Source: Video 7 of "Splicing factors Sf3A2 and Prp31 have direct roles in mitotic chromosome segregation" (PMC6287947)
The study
The authors ask whether the pre-mRNA splicing factors Sf3A2 and Prp31 act in mitosis directly or only through splicing. They use RNAi in cultured cells and larval brains, and inject antibodies into living Drosophila embryos to perturb the proteins acutely.

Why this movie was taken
It is one of the embryo injections made at different cell-cycle stages. A syncytial Drosophila embryo (many nuclei sharing one cytoplasm, injected at about cycle 10-11) expresses tubulin-GFP (green, microtubules) and histone-RFP (red/orange, chromosomes). It was injected with affinity-purified anti-Sf3A2 antibody; filming generally began no more than 30 s after injection. In this movie imaging begins after nuclear envelope breakdown. Single panel; spinning-disk confocal, maximum projections of five slices, at 22°C. The printed clock runs from 00:00 to 03:52 (read as min:s), counted from the start of imaging. Scale bar 10 µm.

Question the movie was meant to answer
When the antibody is present in an embryo already in mitosis, what do the spindles and chromosomes do over the next few minutes?

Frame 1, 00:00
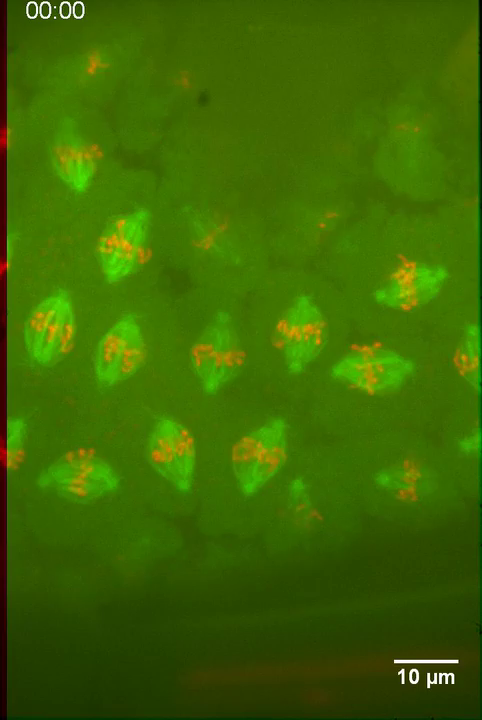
The nuclei of this syncytial embryo divide in near synchrony in shared cytoplasm, so injected antibody can diffuse to many spindles at once. Normally, after nuclear envelope breakdown, tubulin-GFP microtubules from the two centrosomes and around the chromosomes build a bipolar spindle. Kinetochores then capture microtubule bundles, chromosomes line up at the equator, and anaphase follows within minutes. These early cycles run largely on maternal RNA and protein with little zygotic transcription, so a defect arising within minutes of blocking Sf3A2 would be hard to blame on failed splicing and would point to a direct role in mitosis.

The nuclei are now in late prometaphase, approaching metaphase. Nearly every clearly focused spindle is already bipolar, roughly 12 µm long, with tapered poles and microtubule bundles running toward the chromosomes. The histone-RFP chromosomes are condensed and gathered around the equator, but in ragged bands with individual arms and some chromosomes sitting off the plate, and no sister sets have separated. Bipolarity was therefore established by the start of filming. The raggedness could be ordinary unfinished congression or an early antibody effect; one frame cannot decide. The faint spindles probably lie partly outside the imaged slices, so their weak tubulin signal should not be read as microtubule loss.

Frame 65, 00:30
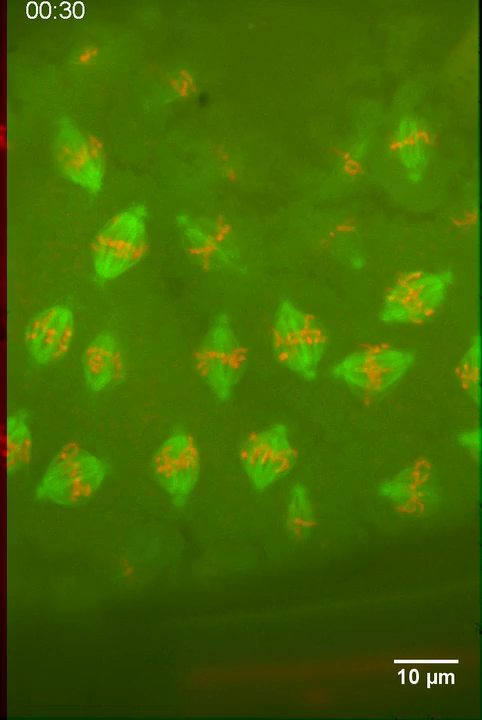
The spindles hold their bipolar shape while the chromosomes keep moving without settling into compact plates, so the embryo is still in prometaphase. Alignment is uneven: one upper-left nucleus has drawn its chromosomes into a tighter equatorial band, but several lower ones remain scattered, with arms or whole chromosomes looping away from the equator. No sister sets have separated. Motors and microtubule growth and shrinkage are evidently still repositioning chromosomes. Unstable kinetochore attachments, which would keep the spindle checkpoint active, could explain the lack of progress, but attachment is not visible here and 30 seconds is too short to call an arrest.

Most spindles keep their length, while a few become shorter and blunter, from about 12 to 9–10 µm. That could be early loss of pole-to-pole support, or spindles tilting out of the projected slices. A nearly invisible spindle at the upper right has emerged as a clear bipolar one, supporting the earlier reading that faint spindles were partly out of focus.

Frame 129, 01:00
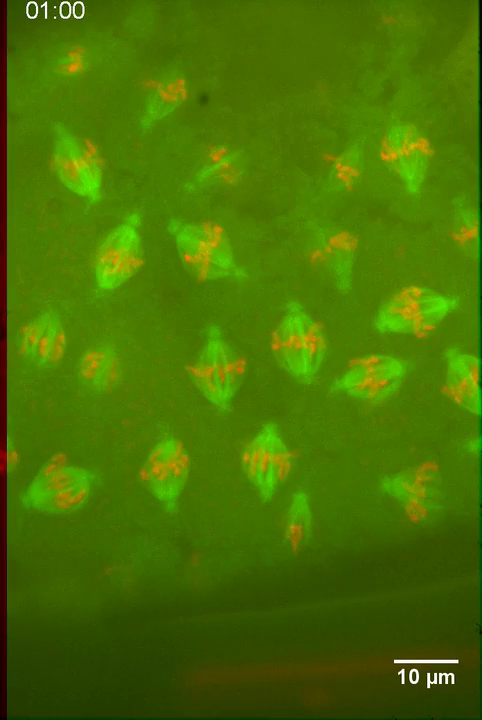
The spindles are stable enough to keep their bipolar form and still move chromosomes, but alignment remains uneven and no nucleus yet shows two sister sets. In the central right-hand spindle, a chromosome lying toward one pole joins the equatorial group by about 00:50, flanked by distinct microtubule bundles. Below it, a blunt spindle lengthens from about 10 to 12 µm, its poles taper, and its chromosomes gather around the equator. Congression forces therefore still work here, and this recovery argues against progressive spindle collapse.

Other nuclei make little headway: the neighbouring right-hand spindle keeps rearranging arms across a wide zone. The nucleus that had the tight band is the exception. From about 00:50 to 01:00 its chromatin opens out along the spindle axis while its neighbours' bands stay put. That could be lost alignment through unstable kinetochore–microtubule attachment, rotation, or the first poleward movement in a nucleus slightly ahead of the rest; one nucleus cannot decide. Elsewhere, absence of anaphase is consistent with an active checkpoint, but one minute is too short to call an arrest. More upper spindles are emerging, probably as they enter the imaged slices.

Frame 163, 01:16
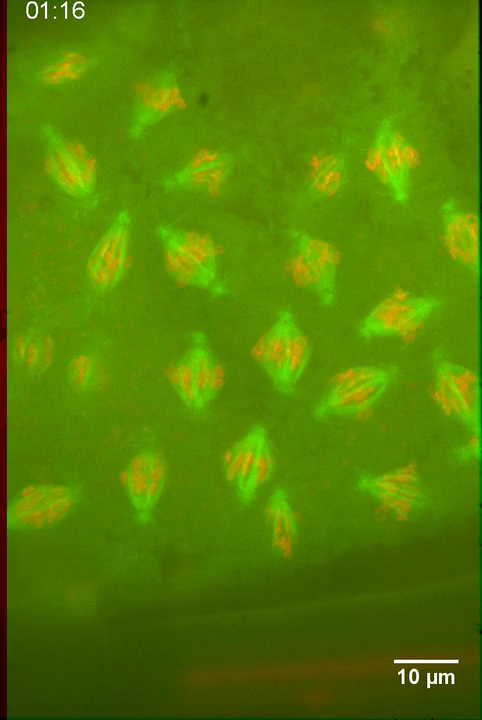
The chromosomes begin to leave their equatorial bands and stretch along the spindle axis, not everywhere at once but from one side of the field, while the spindles stay bipolar and about 12 µm long. The left-hand nucleus that was already opening has its chromatin lengthwise, parallel to the microtubule bundles, by about 01:08. Most central and right-hand nuclei still hold ragged bands at 01:04; their histone-RFP starts to broaden around 01:10, and at 01:16 it shows axial streaks but is mostly still wider across the spindle than along it.

A staggered but close start suggests a trigger spreading through the shared cytoplasm, probably anaphase onset: the APC/C activates separase, sister cohesion is cut, and kinetochore microtubules pull chromatids poleward with their arms trailing. In other syncytial embryos anaphase onset crosses the embryo as a wave and is followed by collective displacement of the nuclei [PMC3813724]. If this is anaphase, the checkpoint has been satisfied or bypassed, and the early loosening was probably its first sign rather than lost alignment. Because alignment was incomplete, sisters might separate unevenly.

No clear gap yet divides two sister sets, so a spreading loss of alignment, with sisters still joined, remains possible. Two separating sets would support anaphase, whereas continued scattering would support failed alignment.

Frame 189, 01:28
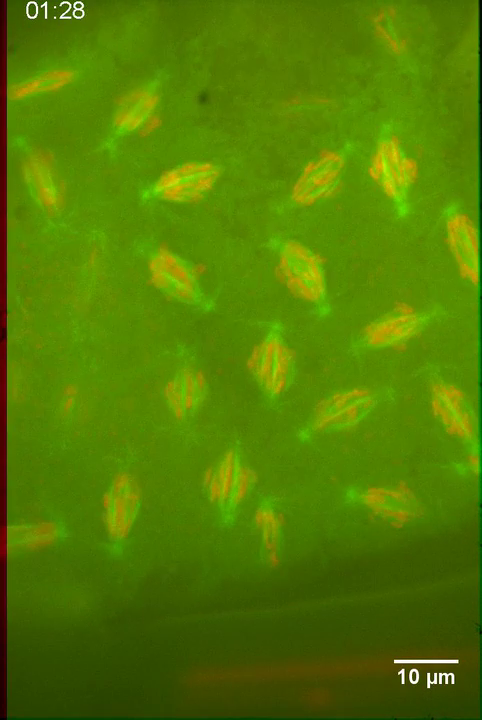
The chromosomes keep extending poleward inside intact bipolar spindles, which now favours anaphase over simple loss of alignment. Between 01:16 and 01:28 the histone-RFP in the central spindle lengthens from about 6 to 9 µm while its poles stay about 13 µm apart. That fits anaphase A, in which kinetochore microtubules shorten and draw chromatids poleward before the spindle elongates. Many spindles slim as their chromosomes align lengthwise around bright axial microtubule bundles, though a few still have arms projecting sideways.

Even so, no spindle shows a clear equatorial gap: histone-RFP streaks still run across the middle. At typical chromatid speeds, arms could still overlap after some 15–20 seconds, so this may be early anaphase. Persistent streaks would instead suggest lagging chromatids or incompletely separated sisters.

Most nuclei drift together, probably carried by flow of the shared cytoplasm. Some left-hand spindles fade as they move, so leaving the imaged slices is likelier than microtubule loss.

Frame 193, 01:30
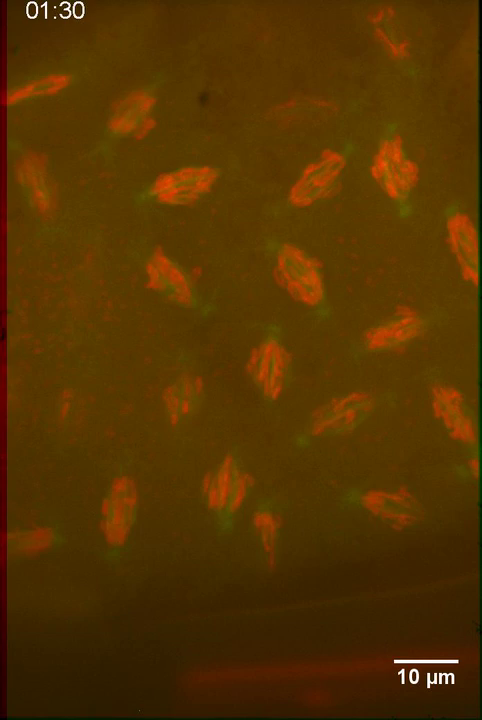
The chromosomes change little in these two seconds: they still lie as lengthwise strands inside bipolar spindles, without forming two sets. The tubulin-GFP signal drops abruptly everywhere, including the cytoplasm between spindles and the area outside the embryo, so this is almost certainly a change in acquisition or display, not microtubule loss. Depolymerising microtubules would release tubulin into the cytoplasm and should raise its signal, yet that dims too. Faint poles also remain where they were.

With less tubulin signal over them, the histone-RFP chromosomes are easier to read. In the central spindle they still span about 9 µm, and many strands cross the equator instead of leaving a gap. Nearly every nucleus has parallel strands running pole to pole, which fits anaphase better than chromosomes scattered by failed alignment. The missing gap is not yet abnormal: in the study's mock-injected embryo, strands also overlap across the equator for about 25–30 seconds after they first stretch. Ordinary early anaphase, lagging chromatids and sisters still joined all remain possible.

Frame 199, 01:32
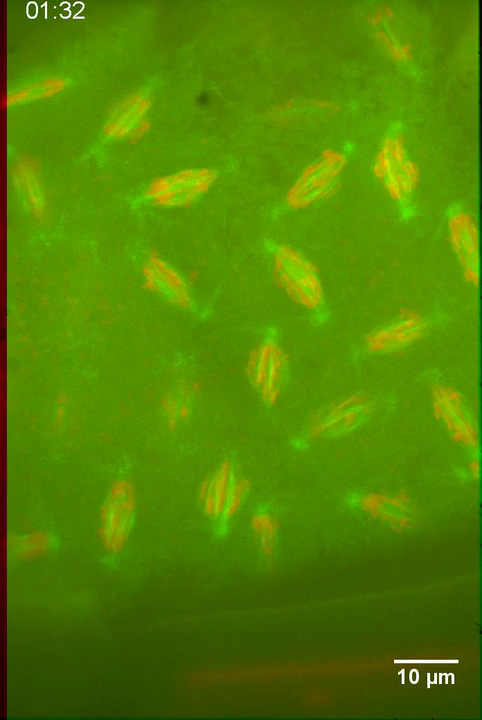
The spindles are intact and bipolar, and the chromosomes have not visibly progressed in these two seconds. Tubulin-GFP returns at once to every spindle, the surrounding cytoplasm and the area outside the embryo. This confirms that the drop at 01:30 was in acquisition or display: spindles that had lost their microtubules could not rebuild the same bundles and poles in the same places this quickly.

With both markers readable, bright microtubule bundles lie between lengthwise histone-RFP strands, most clearly in the central spindle and the one below it, and short astral microtubules still radiate from many poles. The spindle framework therefore persists while the chromatin stays spread along it, still about 9 µm in the central spindle and with no equatorial gap. Any fault probably lies in how chromosomes attach, align or separate rather than in keeping microtubules assembled. Two seconds cannot distinguish slow anaphase with overlapping arms from sisters that remain joined or scattered.

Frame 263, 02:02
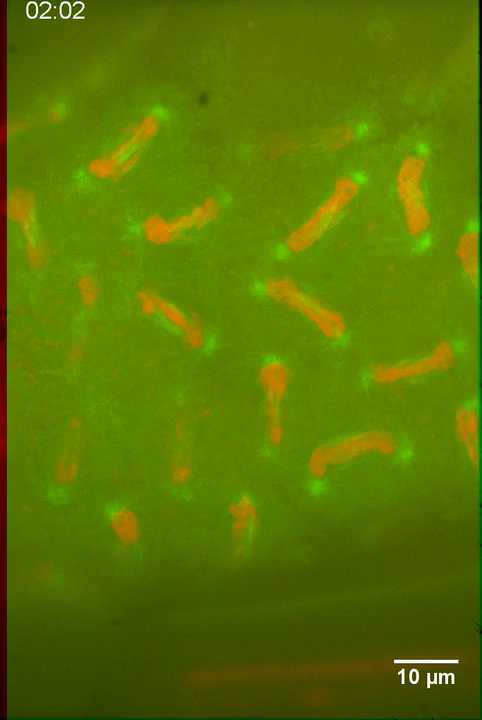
The nuclei are now clearly in anaphase, but their chromatids are not coming apart cleanly. Histone-RFP gathers into masses toward opposite poles by about 01:46, yet thick chromatin still joins many pairs at 02:02, so the chromosomes look like dumbbells or rods. Chromatin in the best-focused spindles lengthens from about 12 to 15 µm, while their poles separate by only about 2 µm. Poleward pulling therefore works, with modest spindle elongation. Failed alignment alone would not build paired polar masses.

Some 45 seconds after the first stretching, brief overlap of trailing arms no longer readily explains the bridges: at the same stage in the study's mock-injected embryo most sister sets are apart or joined only by thin threads, although its poles also move apart by only about 2–3 µm. Sisters still held by cohesion or tangled DNA, or lagging chromatids attached to both poles, are probable causes. Spindle microtubules still run alongside the joined chromatin, but they have not bundled into the bright central spindle that sits between separated sisters in that control. Some spindles bend, perhaps because the bridges resist separation. Several pairs look unequal, suggesting missegregation, though tilt could contribute. Refocusing around 01:52 brings faded spindles back, so their dimming was not disassembly.

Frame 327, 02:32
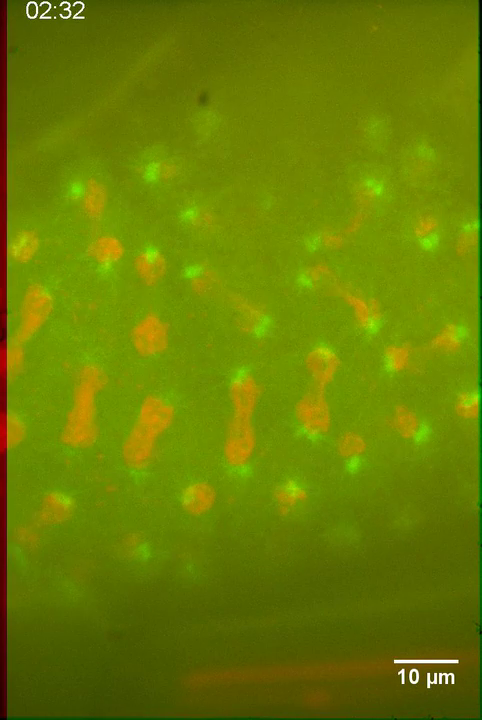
The embryo is leaving mitosis into telophase although many sister sets remain joined, and its spindles come apart without leaving a central spindle. Tubulin-GFP bundles alongside the chromatin weaken from about 02:02 and are essentially gone by 02:18, while the centrosomes persist as compact asters. In the study's mock-injected embryo, bright midzone bundles stay between the daughters for more than a minute and a half after chromosomes first stretch; none appears between these pairs. Chromatin filling the equator may keep antiparallel microtubules from bundling, or the antibody may affect midzone assembly more directly. The histone-RFP masses swell, round up and grow paler, some with hollow centres, which fits decondensation and probably nuclear envelope reassembly. Falling Cdk1 activity would normally drive these changes, so the unresolved chromatin has evidently not held the cycle back.

The outcome differs between nuclei. One left-hand pair is joined only by a thread by about 02:18 and shows two separate nuclei at 02:32, about 11 µm apart, much like late threads in the control. Its masses hardly move apart as the thread vanishes, so the link probably broke, retracted or resolved, though it could have left focus. Several lower pairs instead remain thick dumbbells. With little poleward force left to separate them, they may re-form as joined nuclei. Upper nuclei dim abruptly at about 02:20–02:22, when the focus changes, and then drift away, so their fate is unclear.

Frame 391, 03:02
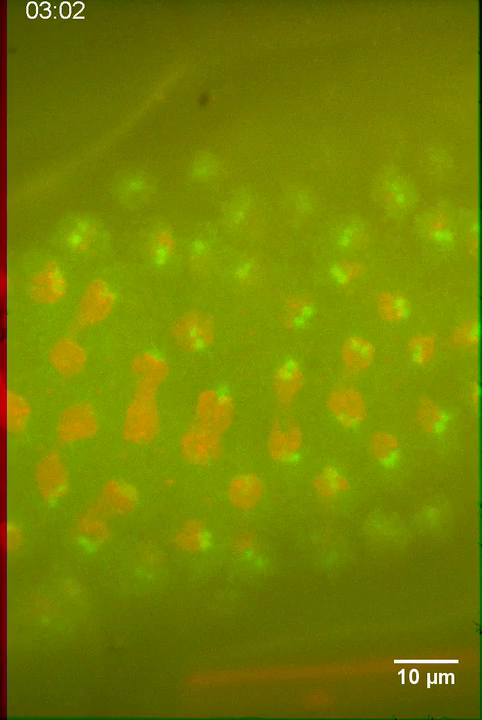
The embryo is moving from telophase toward interphase: its nuclei keep swelling and paling as chromatin decondenses, while their centrosomes advance toward the next cycle. Many asters now resolve into two adjacent tubulin-GFP spots, probably sister centrosomes separating on schedule, so the centrosome cycle is not waiting for chromatin to separate.

The joined pairs diverge further. One right-hand pair with a narrow neck becomes two round nuclei by about 02:52, and its left neighbour thins to a faint waist by 03:02, yet in both the masses stay about 8–9 µm apart. Their links probably retract into the nuclei or resolve as envelopes close, rather than being pulled apart. This revises my last note: loss of spindle bundles does not doom every bridge. Two thicker-bridged pairs farther left stay broadly joined, one as a swollen, lobed mass, and are probably becoming single nuclei with unseparated DNA. Missing bridges among the upper nuclei may simply be out of focus.

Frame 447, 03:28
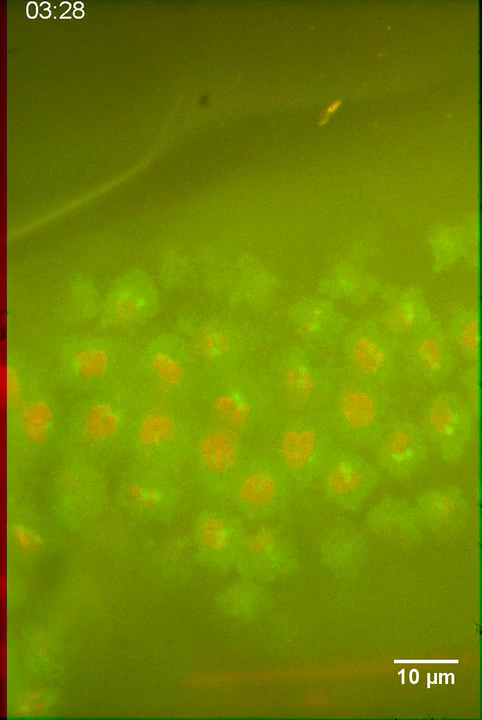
The embryo's nuclei settle further into interphase, and links between daughters keep thinning, though not equally. The thick left-hand dumbbell narrows from a broad neck to a tapering tail between about 03:06 and 03:24; by 03:28 its masses have centres roughly 9.5 µm apart and only a faint haze of chromatin between them. This weakens my last note's prediction that it would become a single nucleus. The neighbouring broad pair behaves differently: its two lobed masses stay only about 6.5–7 µm apart, with histone-RFP still plainly filling the space between them, so it remains joined. Chromatin withdrawal into re-forming envelopes probably clears the thinner bridges, but separate nuclei need not have equal or intact chromosome sets.

Around many nuclei, tubulin-GFP spreads into broad, soft-edged halos, probably growing interphase astral arrays; some nuclei have paired centrosomes at opposite sides. The upper nuclei fade as the embryo's upper edge moves inward, probably through cortical contraction, cytoplasmic flow or deformation after injection, so their fading does not mean they are lost.

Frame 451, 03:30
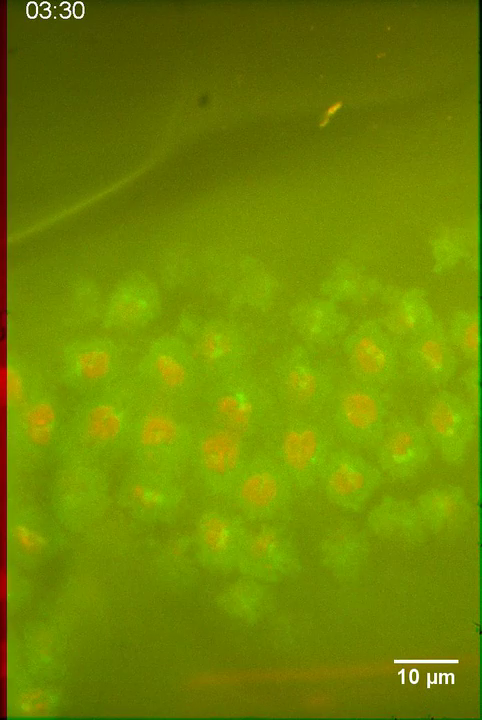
The embryo's nuclei remain in early interphase, with no visible step in the cycle over these two seconds. Histone-RFP is still pale and decondensed, paired centrosomes sit beside many nuclei, and the soft tubulin-GFP halos persist. The haze between the left-hand daughters is fainter still, which supports the last note's reading that this thick bridge is clearing. Their neighbours to the right remain linked by chromatin about half as bright as the masses themselves.

Several central nuclei are still notched or lobed rather than round, and two of them, one split and one deeply lobed below it, are the daughters of that linked pair. They may have enclosed lagging or unevenly separated chromatin, but incomplete decondensation or indentation by nearby centrosomes could look similar.

Nuclei and their halos drift together by up to about 0.5 µm, more on the left than the right, while a speck outside the embryo stays put. Cytoplasmic flow or cortical deformation therefore explains this better than stage movement. The upper halos keep dimming, probably because they are leaving the imaged slices.

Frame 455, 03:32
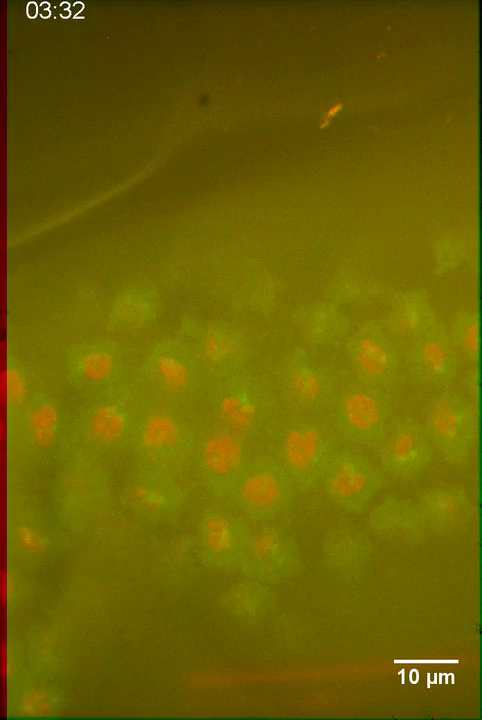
The embryo's nuclei stay in early interphase, with no visible step in the cycle over these two seconds. Tubulin-GFP dims abruptly in the halos, the cytoplasm between them and the area outside the embryo alike, repeating the drop at 01:30. It is therefore almost certainly an acquisition or display change, not microtubule loss, and the brightest centrosomes and faint halos remain in place.

With less tubulin signal over them, the nuclei's chromatin outlines are easier to judge. One central nucleus is heart-shaped, and its notch faces the sister to which it was bridged until about 03:10, so the notch probably marks where that link entered. Its upper-left neighbour, beside bright centrosomes, is still split into lobes and joined by dimmer chromatin to its own deeply lobed sister, so these shapes belong to the chromatin itself. Lobes could reflect uneven segregation or centrosomes indenting the envelope; chromosome content is not visible here. The left-hand daughters show almost no remaining link, and nuclei still drift about 0.5 µm with the cytoplasm.

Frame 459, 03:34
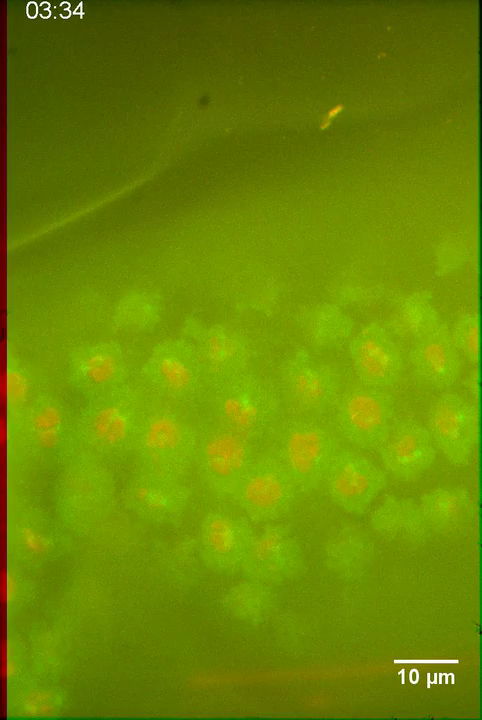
The embryo's nuclei remain in early interphase, with no step in the cycle over these two seconds. Tubulin-GFP returns everywhere at once, including outside the embryo, confirming that the dimming at 03:32 was an acquisition or display change; the same halos and centrosomes reappear in place.

With tubulin readable again, darker gaps separate many halos, especially on the right, so each nucleus probably organizes its own astral territory in the shared cytoplasm. Halos with little or no histone-RFP most likely surround nuclei outside the imaged slices, though centrosomes without nuclei cannot be excluded.

In the split central nucleus, bright tubulin sits in the cleft between the lobes, on the side away from its sister, which favours centrosomal indentation there. A weaker focus lies near the notch of the deeply lobed sister, also on its outer side. The heart-shaped neighbour has no tubulin focus in its notch, which faces inward to its former sister, so a leftover from the bridge or incomplete decondensation remains possible. Cytoplasmic drift continues.

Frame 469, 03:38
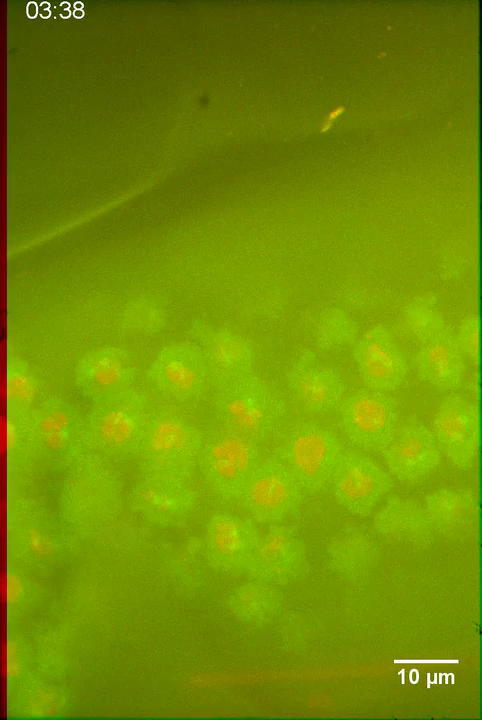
The embryo stays in early interphase, and the astral territories around its nuclei are now more distinct. Tubulin-GFP halos, including several on the left, have clearer, scalloped edges with darker gaps between neighbours. Astral microtubules are probably still extending, but shifting focus could sharpen the edges too, so growth is not proven.

Nuclear shapes remain mixed. The heart-shaped central nucleus keeps its notch, and its split neighbour still has bright tubulin in its cleft, so neither resolves. A left-hand nucleus whose cleft held bright tubulin now looks rounder, so some indentations may come from centrosomes or viewing depth rather than missegregation. Near the left edge, a two-lobed mass shows a sharper waist; it could be an incompletely separated pair, a lobed nucleus or two overlapping nuclei.

Nuclei move together by about 0.5–1 µm, farther on the left, as the embryo's edge shifts inward. The upper halos fade further, consistent with continued cortical deformation or cytoplasmic flow carrying them out of focus.

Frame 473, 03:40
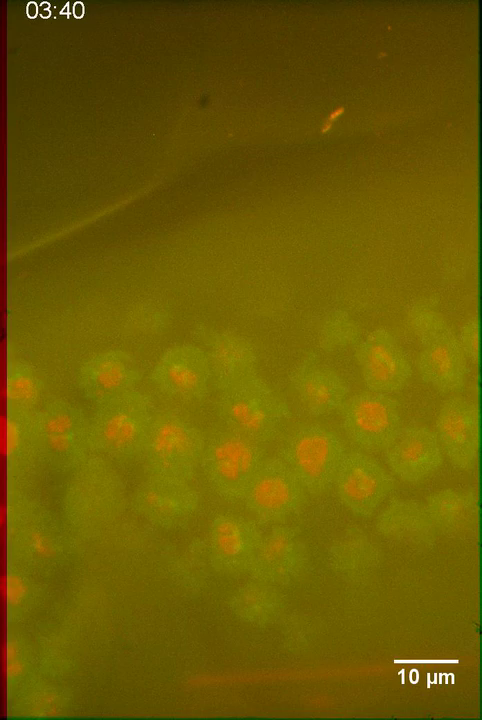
The embryo stays in early interphase, with no step in the cycle over these two seconds. Tubulin-GFP dims across the halos, the cytoplasm and the area outside the embryo together, the same acquisition or display change seen at 01:30 and 03:32, so the astral arrays have not collapsed.

With tubulin dimmer, the chromatin shows how unevenly these nuclei have re-formed. Some are smooth and round, but the split central nucleus keeps its cleft, and its lower-left sister is deeply lobed, with dim chromatin still between them. Farther left, the lower daughter of the former dumbbell is ragged and has a thin histone-RFP tail. The tail lies on the side away from its sister, so it is more likely a small fragment or stray chromosome arm than the remains of their bridge. The nucleus I called heart-shaped now looks more like a teardrop with only a shallow notch on its sister-facing side. Its tapered end points away from that sister and so does not mark a withdrawn bridge; viewing angle or the pull of its own centrosomes could shape it.

Nuclei still drift together, about 0.7 µm on the left and less on the right, consistent with continuing cytoplasmic flow or cortical deformation.

